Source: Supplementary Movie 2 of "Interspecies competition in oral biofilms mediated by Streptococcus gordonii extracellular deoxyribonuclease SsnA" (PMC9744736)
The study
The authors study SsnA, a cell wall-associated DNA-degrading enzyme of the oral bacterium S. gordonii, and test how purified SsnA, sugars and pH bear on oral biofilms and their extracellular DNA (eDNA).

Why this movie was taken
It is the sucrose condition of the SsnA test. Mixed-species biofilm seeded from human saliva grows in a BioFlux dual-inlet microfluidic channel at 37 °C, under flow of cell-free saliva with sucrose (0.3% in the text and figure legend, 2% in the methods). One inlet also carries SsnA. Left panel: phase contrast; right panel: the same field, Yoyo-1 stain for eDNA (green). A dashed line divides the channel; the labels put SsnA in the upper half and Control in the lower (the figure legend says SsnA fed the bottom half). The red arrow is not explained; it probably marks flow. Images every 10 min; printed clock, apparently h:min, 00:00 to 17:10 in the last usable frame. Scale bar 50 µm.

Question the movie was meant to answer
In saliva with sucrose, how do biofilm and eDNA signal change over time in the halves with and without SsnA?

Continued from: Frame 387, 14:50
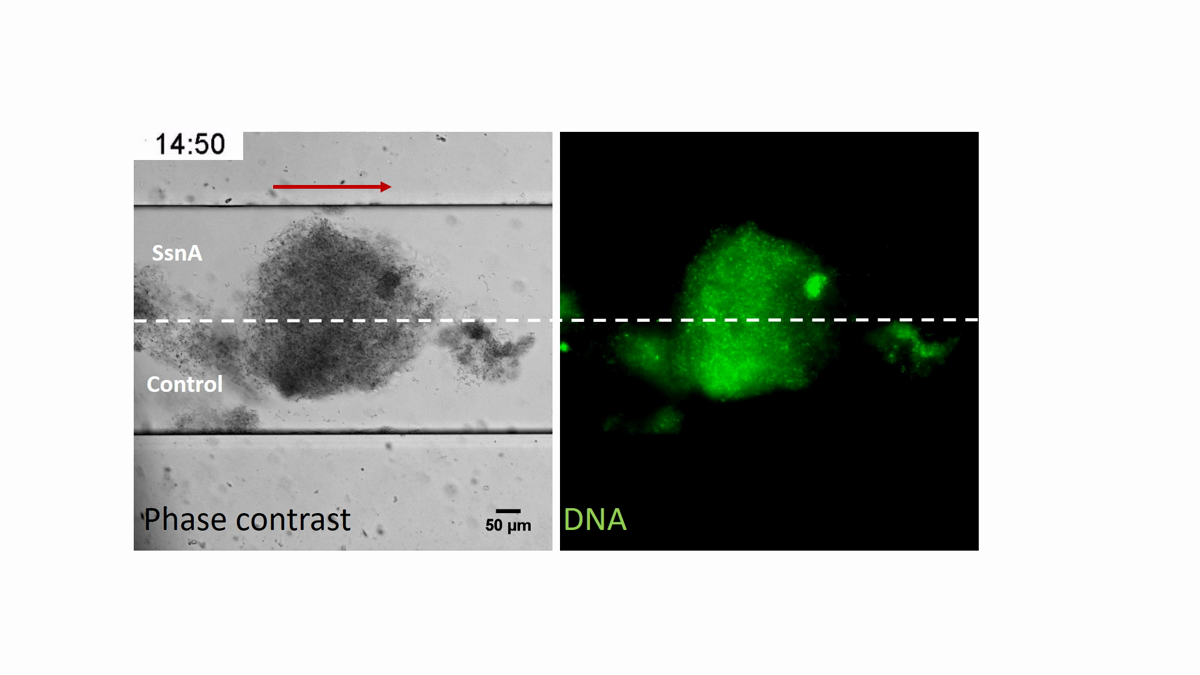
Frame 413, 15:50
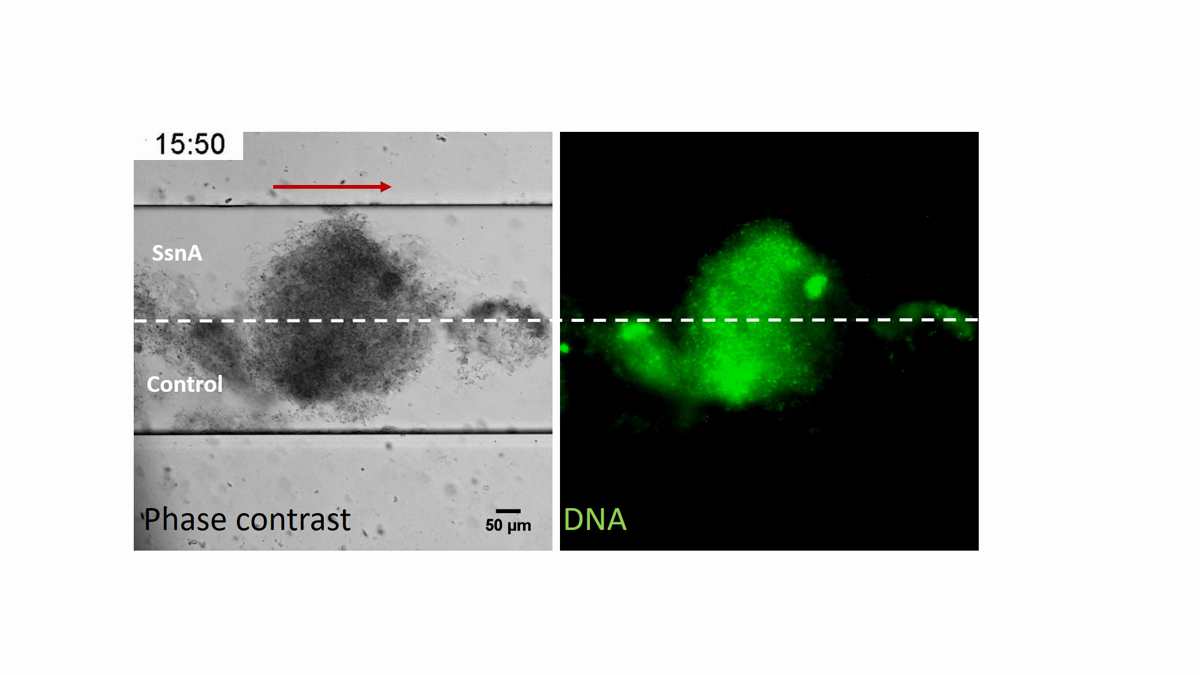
The biofilm is deforming and exchanging material under flow while its DNA signal still rises. The main colony's SsnA-side crest shifts roughly 50 µm downstream over the hour, its fine structure moving as one body, while biomass at the midline moves about 20 µm, the control-side base less, and the compact DNA-bright remnant beside the crest stays put. Displacement that grows away from a firm base suggests viscoelastic creep of loosely held biomass more than uneven growth. The crest now ends only about 25 µm from its wall, so faster flow through the narrowed gap probably adds to the shear. Yoyo-1 brightens in both halves, most strongly at the control-side base, where a sparse fringe of cells also spreads toward the wall.

A DNA-rich clump enters upstream within the SsnA half, stretches along the flow by 15:30 and advances by 15:40. By 15:50 it is gone from there and a bright patch sits on the upstream mass, just inside the control half: probably the same clump, diverted by the obstructing colony and captured across the midline. Such transfer means control-side DNA need not have originated there, and that the midline may no longer separate the two streams cleanly.

The control wall clump mostly disappears by 15:30. The downstream clump rearranges into an arch at the midline by 15:10, then persists with dimmer stain; SsnA digestion is possible, but thinning or defocus could explain it too.

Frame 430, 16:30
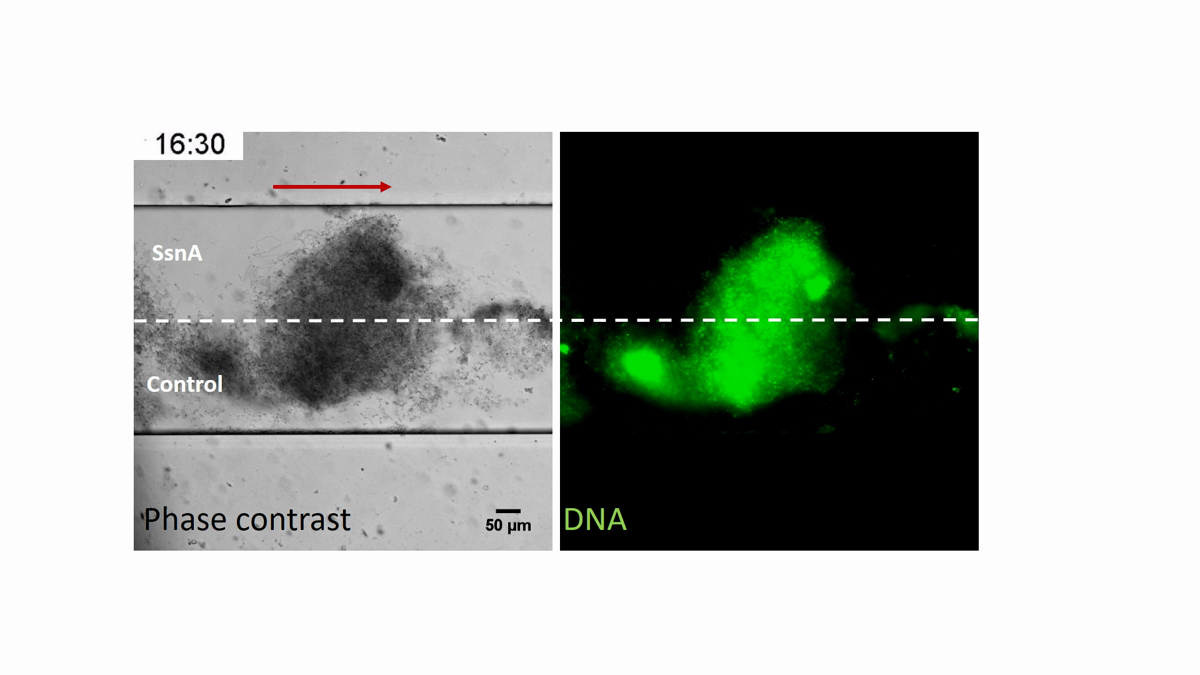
The biofilm is still being reshaped by flow faster than it visibly grows, while Yoyo-1 signal intensifies on both sides. The DNA-rich patch on the upstream mass, probably the captured clump, moves roughly 65 µm deeper into the control half, more than half of that by 16:00, then slows as its brightest part expands. That strengthens the case that some control-side DNA came from material crossing the midline.

The main colony's SsnA-side crest leans another 50–55 µm downstream, more than 1 µm per minute and faster than in the previous hour, leaving sparse chains on its upstream flank, and closes on the DNA-bright remnant, which moves by no more than a few micrometres. Continued creep around a firmer anchor fits a viscoelastic matrix, perhaps bound by glucan and eDNA. Stain rises as the crest crowds there, so compaction may contribute alongside new DNA release, and the dimmer upstream flank reflects biomass moving away rather than visible digestion by SsnA.

Control-side shedding probably also continues: the colony's outer edge becomes notched by 16:10, and loose cells are scattered downstream toward the wall by 16:30.

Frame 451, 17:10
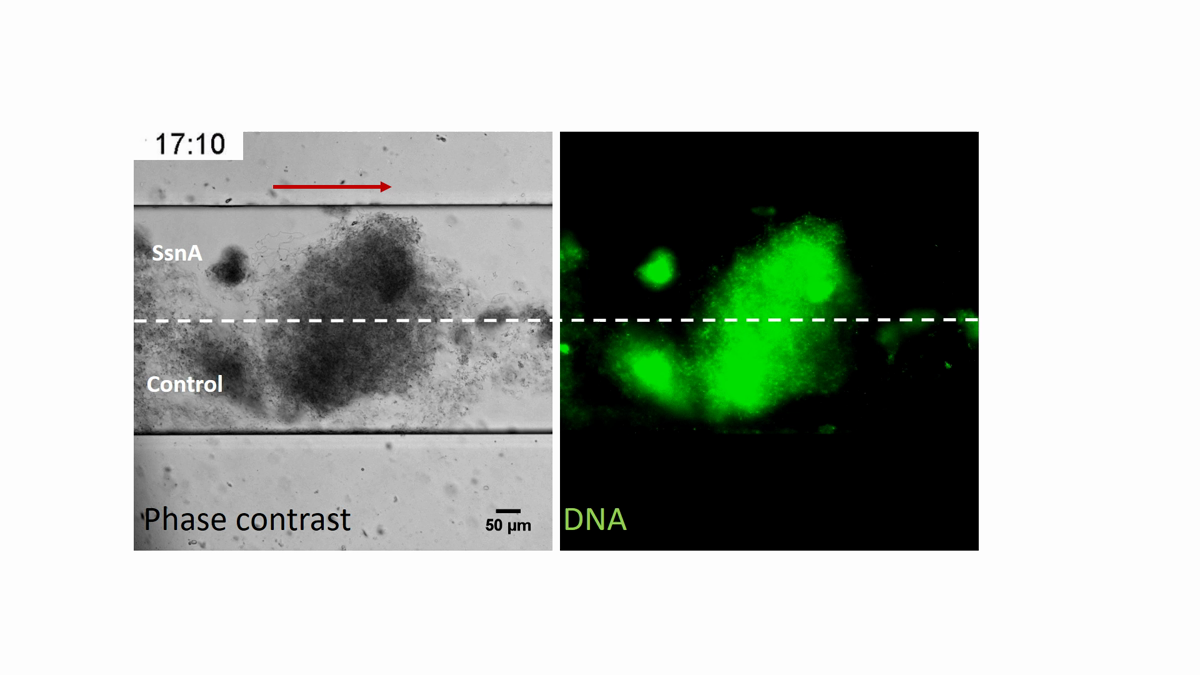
The biofilm keeps accumulating stainable DNA in both halves while flow brings in biomass from upstream. A compact, strongly Yoyo-1-positive clump about 75 µm across appears in the SsnA half between 17:00 and 17:10, too abruptly for growth; it probably detached upstream, so its DNA need not have been made here. Chains and faint stain also gather at that half's upstream edge.

The main colony's crest leans about 40 µm farther downstream and its DNA signal intensifies until the older remnant almost merges with it; the remnant itself now shifts by about 10 µm, as if the crowding crest were finally pushing its anchor. The control-side base edges toward its wall, the captured patch drifts about 20 µm downstream, and loose cells and chains cover more of the floor downstream in the control half.

After 17 hours in sucrose, both halves still hold dense biomass and strong DNA signal, a result that holds whichever half received SsnA. Acid inhibition of the enzyme and glucan support or shielding remain plausible, but pH and glucan are not shown, and one colony spanning a soft boundary cannot exclude a modest enzyme effect.

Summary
Salivary bacteria build a biofilm by attaching, dividing and holding their daughters in a matrix. In oral biofilms generally, that matrix includes sucrose-derived glucans and eDNA. At 00:00 only a few founders are attached and Yoyo-1 signal is absent. A streptococcus-like chain beside the midline doubles in length about every 28 minutes, folds into a microcolony by 04:40 and stays essentially unstained, while an older SsnA-side clump is faintly DNA-positive from about 03:20. The microcolony grows into both halves from about 06:00 and gains Yoyo-1 signal near 05:40–05:50, probably as crowded cells lyse or release DNA. It joins an upstream control-side mass by 10:20 and is about 300 µm wide at 11:30, with DNA through most of it.

Flow then reshapes the biofilm. A control-side lobe creeps, then disappears by 14:30; DNA-rich clumps lodge, move and sometimes vanish; and from 14:50 the SsnA-side crest leans about 150 µm downstream. At 17:10 dense biomass and strong DNA signal remain in both halves. Growth, DNA accumulation, detachment and recapture together produce this structure.

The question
Partly answered. Biofilm and Yoyo-1 signal rise in both halves, from none at 00:00 through the shared colony at 11:30 and 14:50 to extensive, brightly stained biomass at 17:10, when the stained area in the SsnA half is about two-thirds of that in the control half. SsnA therefore did not visibly prevent or clear the biofilm or its DNA under sucrose, and this holds whichever half received enzyme. By contrast, in the companion SsnA movie, probably without sucrose, the half labelled SsnA holds only about a fifth of the control's stained area at 17:10. A modest, passing effect is possible here: at similar density the control side stained about twice as strongly near 09:00, a gap that closed by about 15:00. That would fit an enzyme losing activity as acid builds up, but out-of-focus biomass, colony age or chance could also explain it. One colony dominates and straddles a soft boundary, clumps cross it, and near-saturated signal at 17:10 hides small differences. The movie cannot say why SsnA fails: pH, glucan and enzyme activity are not shown.

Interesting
First, DNA signal lags growth: the founder chain grows from the start, yet its colony is not clearly stained until about 05:40, and its young rim stays dim later. Early cohesion may rely more on glucan than eDNA. The lag is clear, but a detection threshold could contribute; glucan labelling, membrane-integrity stains and early dextranase or DNase treatment would test it.

Second, the biofilm creeps before it fails (13:30–14:30), and the crest later leans around a nearly fixed DNA-bright clump, moving several times farther than the control-side base. This suggests a viscoelastic matrix with uneven anchoring, under flow squeezed by a colony that nearly fills the channel width. I am fairly confident in the deformation, less in its cause; tracking embedded beads during flow steps, with glucan or DNA selectively digested, would test which polymer carries the load.

Third, DNA-rich clumps seem to travel and resettle, one probably crossing the midline around 15:50. Detached aggregates might seed new sites with ready-made matrix. Identity across ten-minute gaps is uncertain; faster imaging of photoconverted cells would confirm it, and following regrowth would show whether they are viable.

